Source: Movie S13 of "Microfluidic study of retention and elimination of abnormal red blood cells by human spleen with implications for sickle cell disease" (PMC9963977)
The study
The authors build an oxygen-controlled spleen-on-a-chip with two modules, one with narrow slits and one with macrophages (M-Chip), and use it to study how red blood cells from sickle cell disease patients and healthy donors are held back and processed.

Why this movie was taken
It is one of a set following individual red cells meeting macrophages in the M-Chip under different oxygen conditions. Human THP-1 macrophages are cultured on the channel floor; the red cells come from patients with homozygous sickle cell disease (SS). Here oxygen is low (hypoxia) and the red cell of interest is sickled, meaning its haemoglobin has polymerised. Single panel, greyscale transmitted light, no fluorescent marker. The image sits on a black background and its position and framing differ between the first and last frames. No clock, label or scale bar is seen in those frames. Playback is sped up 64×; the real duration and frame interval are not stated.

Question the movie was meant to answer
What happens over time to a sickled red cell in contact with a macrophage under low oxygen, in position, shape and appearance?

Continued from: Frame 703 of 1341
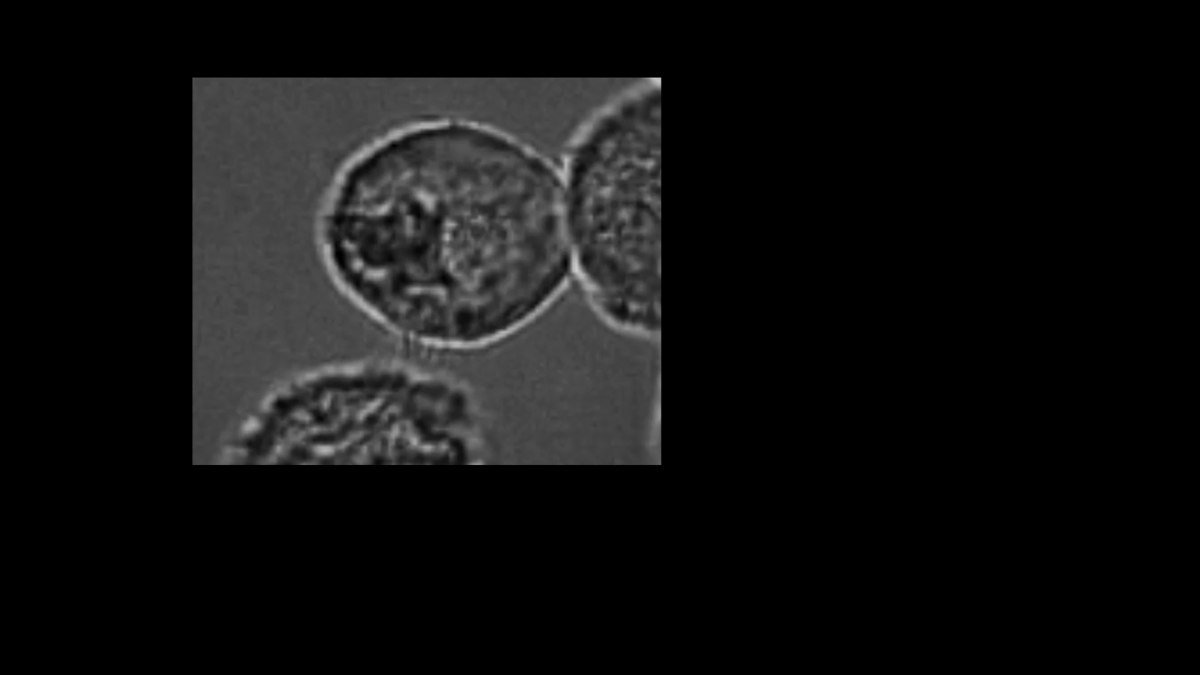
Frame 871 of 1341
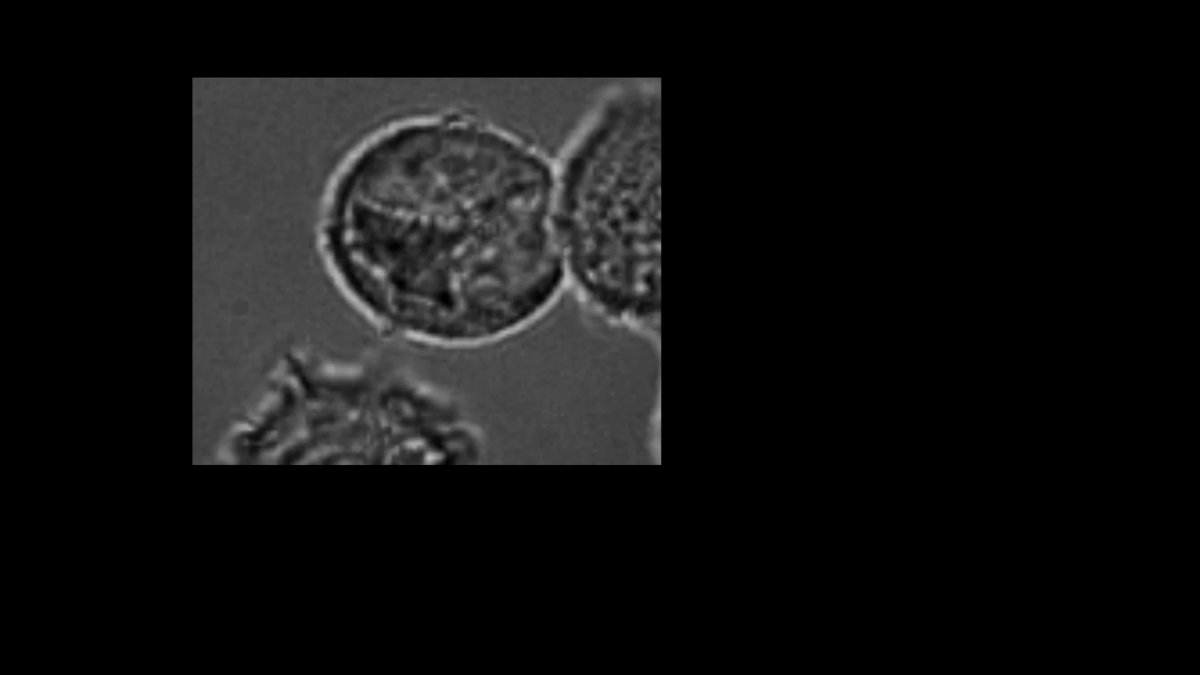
The macrophage now carries the sickled cell as cargo, and the cargo is still stiff. The red cell goes on with a slow turn that began while the wrap was rounding up, its inner end swinging toward the lower margin while the macrophage's outline hardly changes. Its upper edge has now turned by nearly 30 degrees since frame 538. A thin rim of cytoplasm now separates its outer end from the smooth border, strengthening the case for complete engulfment, though a sealed phagosome still cannot be proven. Cytoskeletal forces on the phagosome may turn it, or the rounding cell may simply have carried part of the turn.

The red cell regains a sharp wedge shape with straight edges and pointed corners, and is no shorter than before. The earlier shortening and mottling were therefore probably tilt or overlying cytoplasm, not softening. Polymerised haemoglobin probably still holds the shape, and digestion is not evident. Round bodies grow clearer in the cytoplasm beyond its inner end; they may be vesicles, but focus could contribute.

The macrophage below ruffled, reached the first one's margin, then drew back, without taking hold of the red cell. The contact with the other neighbour broadened.

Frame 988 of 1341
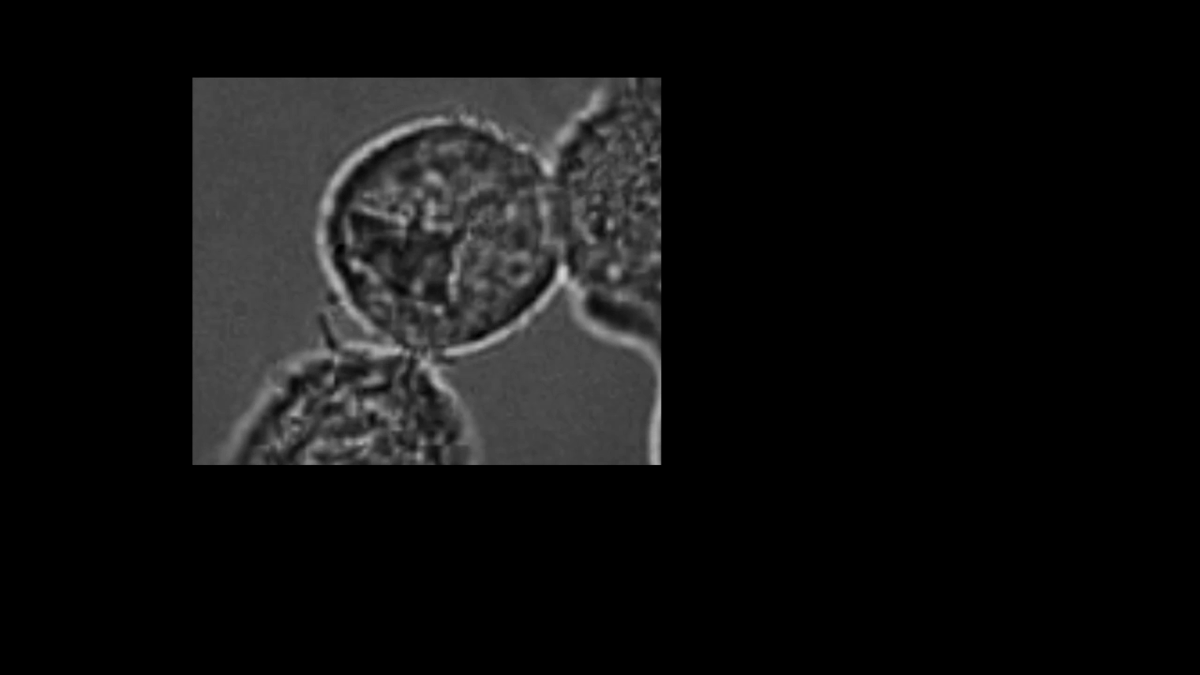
The first macrophage keeps its sickled cargo while the macrophage below makes a lasting contact with it. That neighbour, which had drawn back, pushed a ruffled front upward, touched the first cell's margin about two-thirds of the way through, then broadened the junction as its edge smoothed. Actin-driven probing probably gave way to adhesion, although a thin loop that came and went and a late spike beside the junction show that protrusion continues there. The red cell does not move toward the contact, so there is no sign of a contest for it.

The red cell's earlier pivot has largely stopped. It keeps its pointed outer corner and roughly its length, so polymerised haemoglobin probably still stiffens it. Its interior looks patchier and its lower corner less crisp, but overlying cytoplasm could explain both, and digestion is not evident. Its inner face now appears concave against a rounded, granular region. This may be the nucleus rather than the separate vesicles I suggested, and could be limiting further rotation.

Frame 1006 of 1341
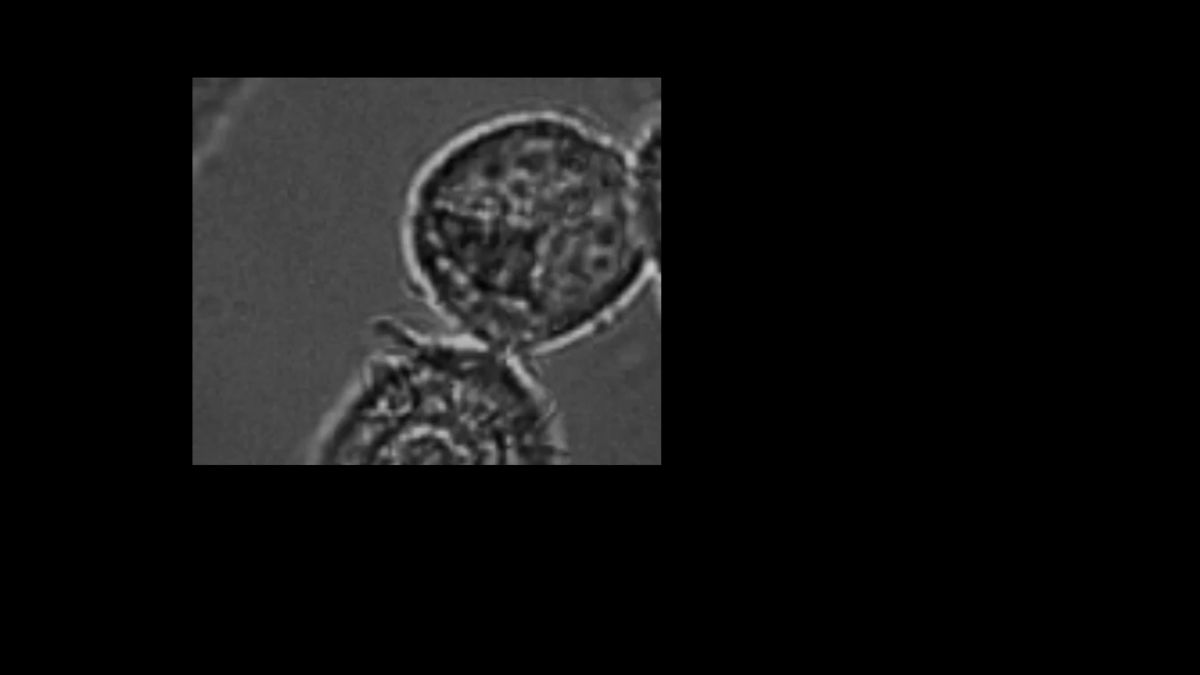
The first macrophage keeps its sickled cargo without visible progress while the stage moves, and all three macrophages stay joined. The red cell holds its position, and its inner face still curves around the same rounded region, where dark spots could be nucleoli. That slightly favours the nucleus, though similar spots elsewhere weaken the case. The red cell's wedge was still sharp midway and blurred only as spots in the surrounding cytoplasm became clearer, so a focus shift explains the patchiness better than haemoglobin loss.

The macrophage below is the most active: its spike lengthens and leans over beside the junction, so it is probably the edge of a ruffle or folding sheet, and small beads appear on the first cell's free margin. Briefly seen almost whole, this neighbour shows no obvious red cell inside.

The other neighbour's lower extension proves to be a process reaching toward more material beyond. The smooth, dark, elongated body at its base could be a red cell, possibly the missing second one, or simply thick cytoplasm.

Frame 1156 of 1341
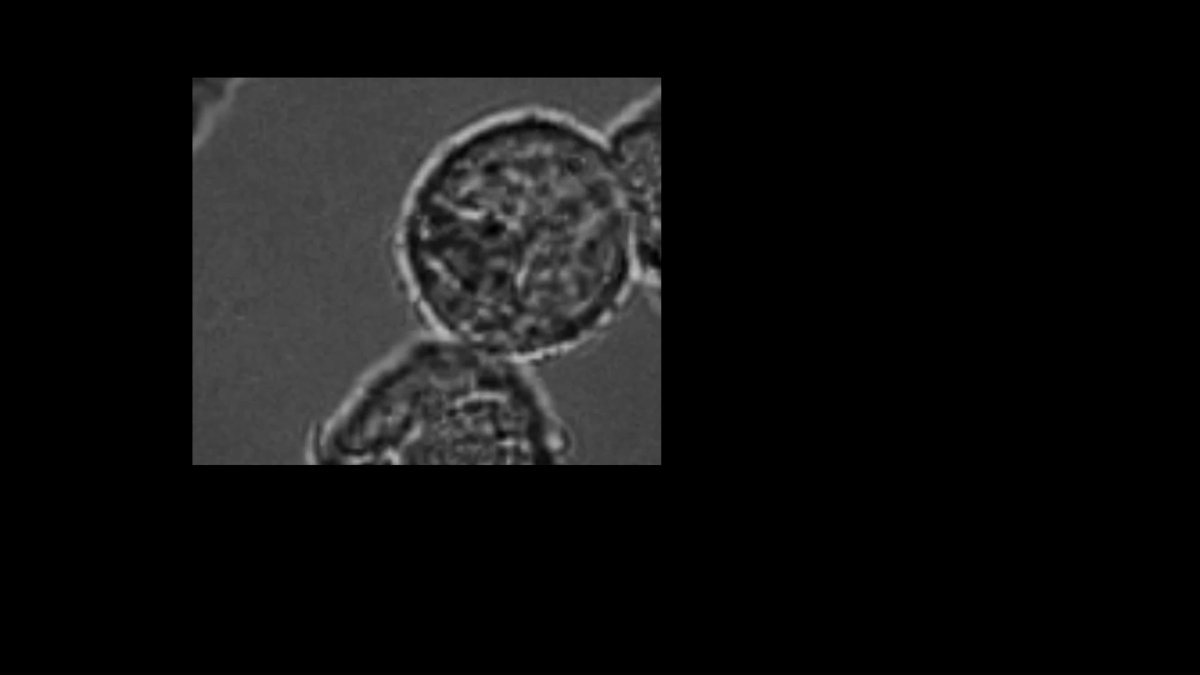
The first macrophage rounds up around its cargo, whose outline becomes less distinct without its contents visibly paling. The macrophage's oval outline becomes nearly circular, probably through cortical tension, while the red cell hardly moves. The wedge keeps its straight edges well past midway. Its interior then looks patchier and the lower corner breaks up, leaving dark pieces between bright lines. The cargo's average darkness and the share of it that is dark stay the same throughout, so there is no sign of haemoglobin loss. In the study's movie of another sickled cell under hypoxia, breakdown looks different: the cargo ends as separate, smooth, round dark bodies. Tilt, overlying cytoplasm or focus could explain the patchiness here, and the cytoplasm grows more mottled too. The cargo's inner face still follows the persistent, smooth-edged rounded region, which strengthens its reading as the nucleus.

Both neighbours tighten their contacts. The macrophage below loses its spike and closes the bright gap at the junction by midway; its ruffling then shifts to its flanks as its top smooths into a dome. The other ruffles beside the first cell, then extends a smooth shoulder along it. Actin-driven probing probably gives way to adhesion, with no sign of cargo transfer.

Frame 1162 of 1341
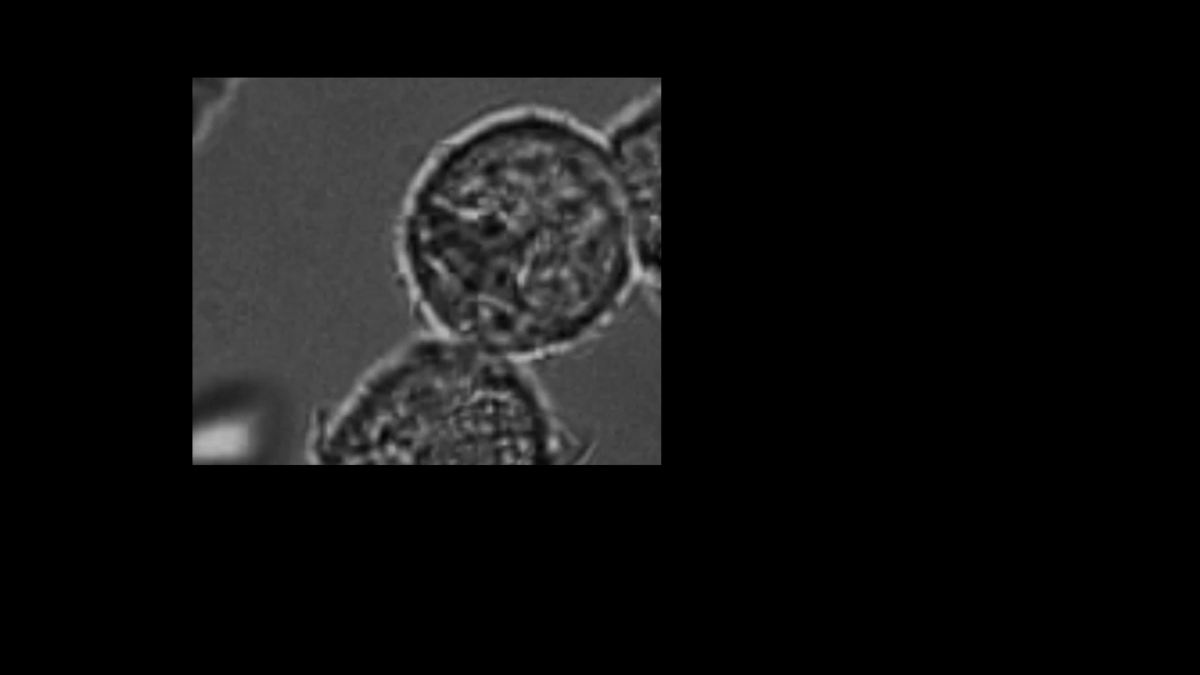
The first macrophage keeps its cargo without visible progress. The cargo still lies against the smooth-edged rounded region, and its dark pieces remain between the same two straight bright lines, so the patchiness neither resolves nor advances. So short an interval cannot separate slow breakdown from tilt or overlying cytoplasm.

A thin curved line does form within the macrophage, between the cargo's lower corner and the junction with the macrophage below, first faint and then a clear arc. It may be a membrane fold on the cell's surface or the edge of a vesicle; nothing ties it to digestion.

The macrophage below extends a thin, curved flap from one flank, probably an actin-driven ruffle, while its contact with the first cell holds.

A free cell, probably a red cell, appears out of focus to the side of the first macrophage and then beside the lower one. If it is one cell, it is passing quickly at a different height, and neither macrophage visibly captures it.

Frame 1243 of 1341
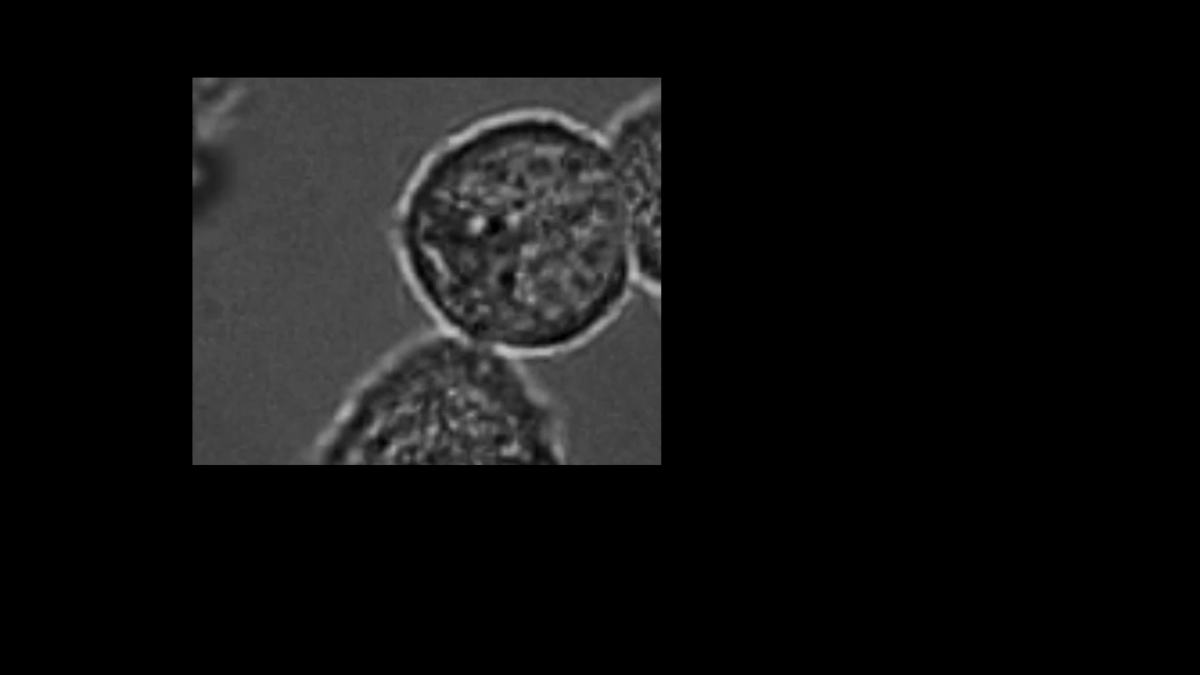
The first macrophage holds its cargo in place while the cargo loses more of its wedge outline, but not its overall darkness. The upper of the two straight bright edges fragments around midway and is hardly traceable by the end, whereas the lower one persists beside the cortex. Dark rounded pieces remain between them, and a bright spot appears late beside one. The phagosome could be remodelling, but the cargo as a whole is no paler, so substantial haemoglobin loss is unlikely. The boundary with the presumed nucleus also sharpens and then fades, so a change of focus or tilt may explain part of the lost outline. Digestion is not shown.

The curved line inside the macrophage vanishes early, which favours a transient membrane fold over a lasting vesicle.

The macrophage below withdraws its flaps early and becomes a smooth dome, as the first cell's beaded margin also smooths. Their junction narrows without separating, probably because cortical tension now outweighs protrusion; the contact is therefore not steadily tightening, as I suggested.

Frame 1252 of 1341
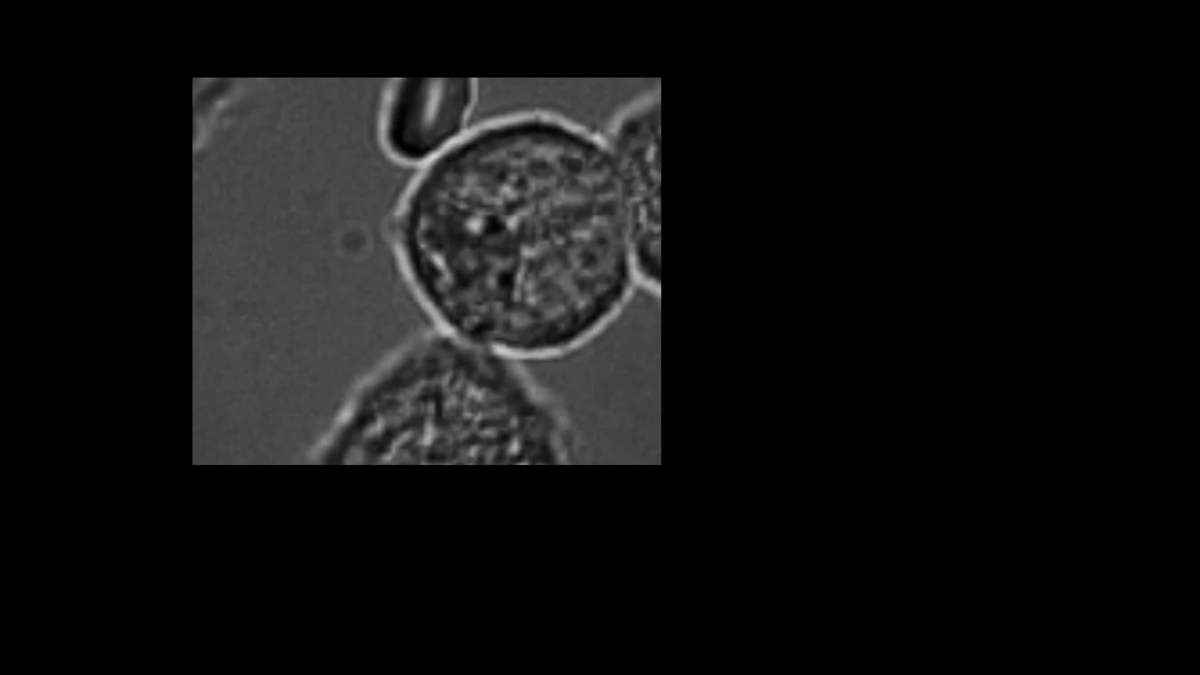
The macrophage with the cargo is being brushed by another free red cell and mounts no visible response. An oval, smooth-edged cell arrives beside the lower macrophage, comes up against the first macrophage's flank, and soon afterwards an elongated cell with a slit-like pale centre rests higher on the same border. This is probably one disc turning towards edge-on, though a second cell is possible. A small out-of-focus particle drifts the same way, so flow probably carries both. The red cell holds its place only briefly at the end, too short a time to tell adhesion from a pause.

Neither view shows the pointed, angular form of the engulfed cell. SS red cells vary in how readily they sickle, and this one may hold less polymer. The macrophage's border stays smooth, with no cup. A faint bump at the earlier touch site was already hinted at beforehand, so contact need not have caused it.

The cargo keeps its dark pieces and persistent lower edge, with no clear further breakdown.

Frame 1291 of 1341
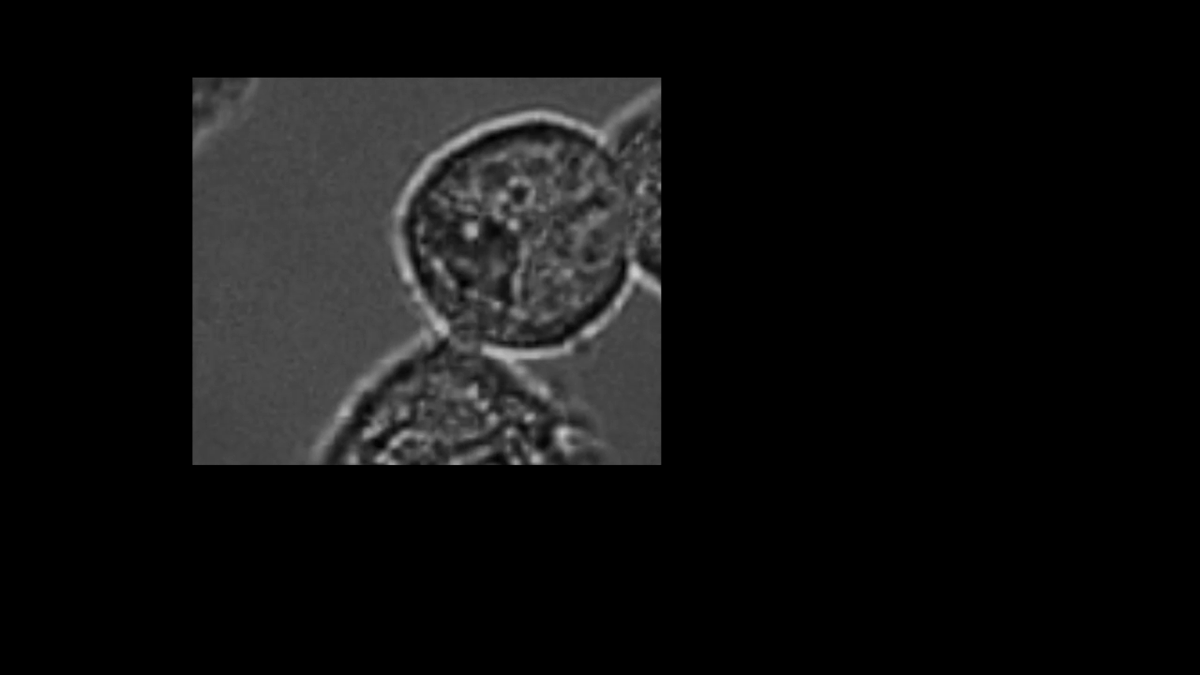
The first macrophage keeps its cargo but not the visiting red cell, which is gone within a few frames. The contact was therefore a brief touch, with no lasting adhesion. Another free cell, probably a red cell, crosses near the lower macrophage just as quickly. The faint bump on the first macrophage's flank flattens only late, long after the visitor left, again arguing against a response to contact.

The cargo changes little. Its average darkness is the same and its interior is no more even than before, but its inner face against the presumed nucleus gradually sharpens into a bright line, and the outer edge beside the cortex persists. Edges that come and go while the darkness stays constant are better explained by focus, tilt or overlying cytoplasm than by slow breakdown, and substantial haemoglobin probably remains. A small ring with a dark centre gradually becomes distinct beside the cargo's upper end; it may be a vesicle, but nothing shows that it came from the red cell.

The lower macrophage resumes ruffling on its free flank, where fringes become a curved flap and then fold over, probably through renewed actin growth, while the junction holds.

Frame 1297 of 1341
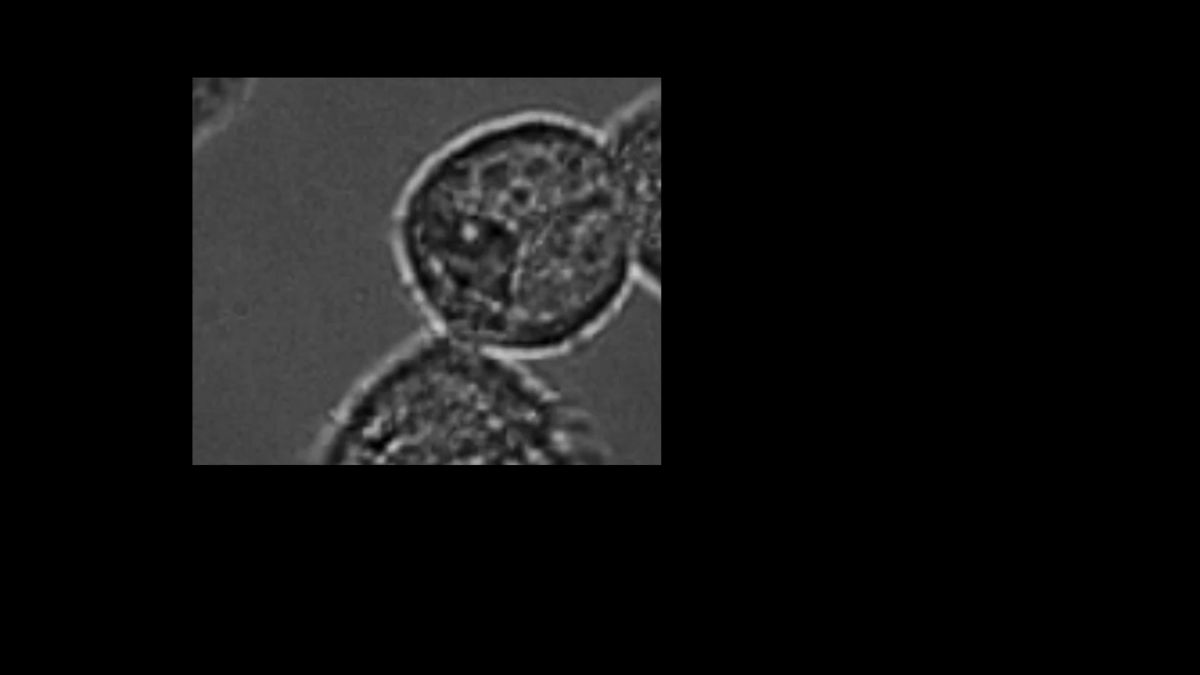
The first macrophage keeps its cargo while another free cell, probably a red cell, passes without being captured. The visitor briefly overlies the junction with the far-side neighbour as a round body with a thick, bright, out-of-focus rim, then is gone within about three frames. It was probably carried by flow above the macrophages, so whether it touched either one is unknown. Neither raises a ruffle or cup, and the cargo does not shift.

The cargo remains dark, with its bright spot and lower edge in place, so no further breakdown is evident. The bright line along its inner face now continues past the cargo's upper corner around the rounded region. It is therefore probably at least partly the nuclear boundary, rather than just the red cell's edge as I implied. The small ring survives the passage and is joined by clearer rounded bodies, probably vesicles, though focus could reveal them.

The lower macrophage's folded flap gives way to fine fringes on its free flank, and a small spike appears on the opposite side, so actin-driven probing continues there.

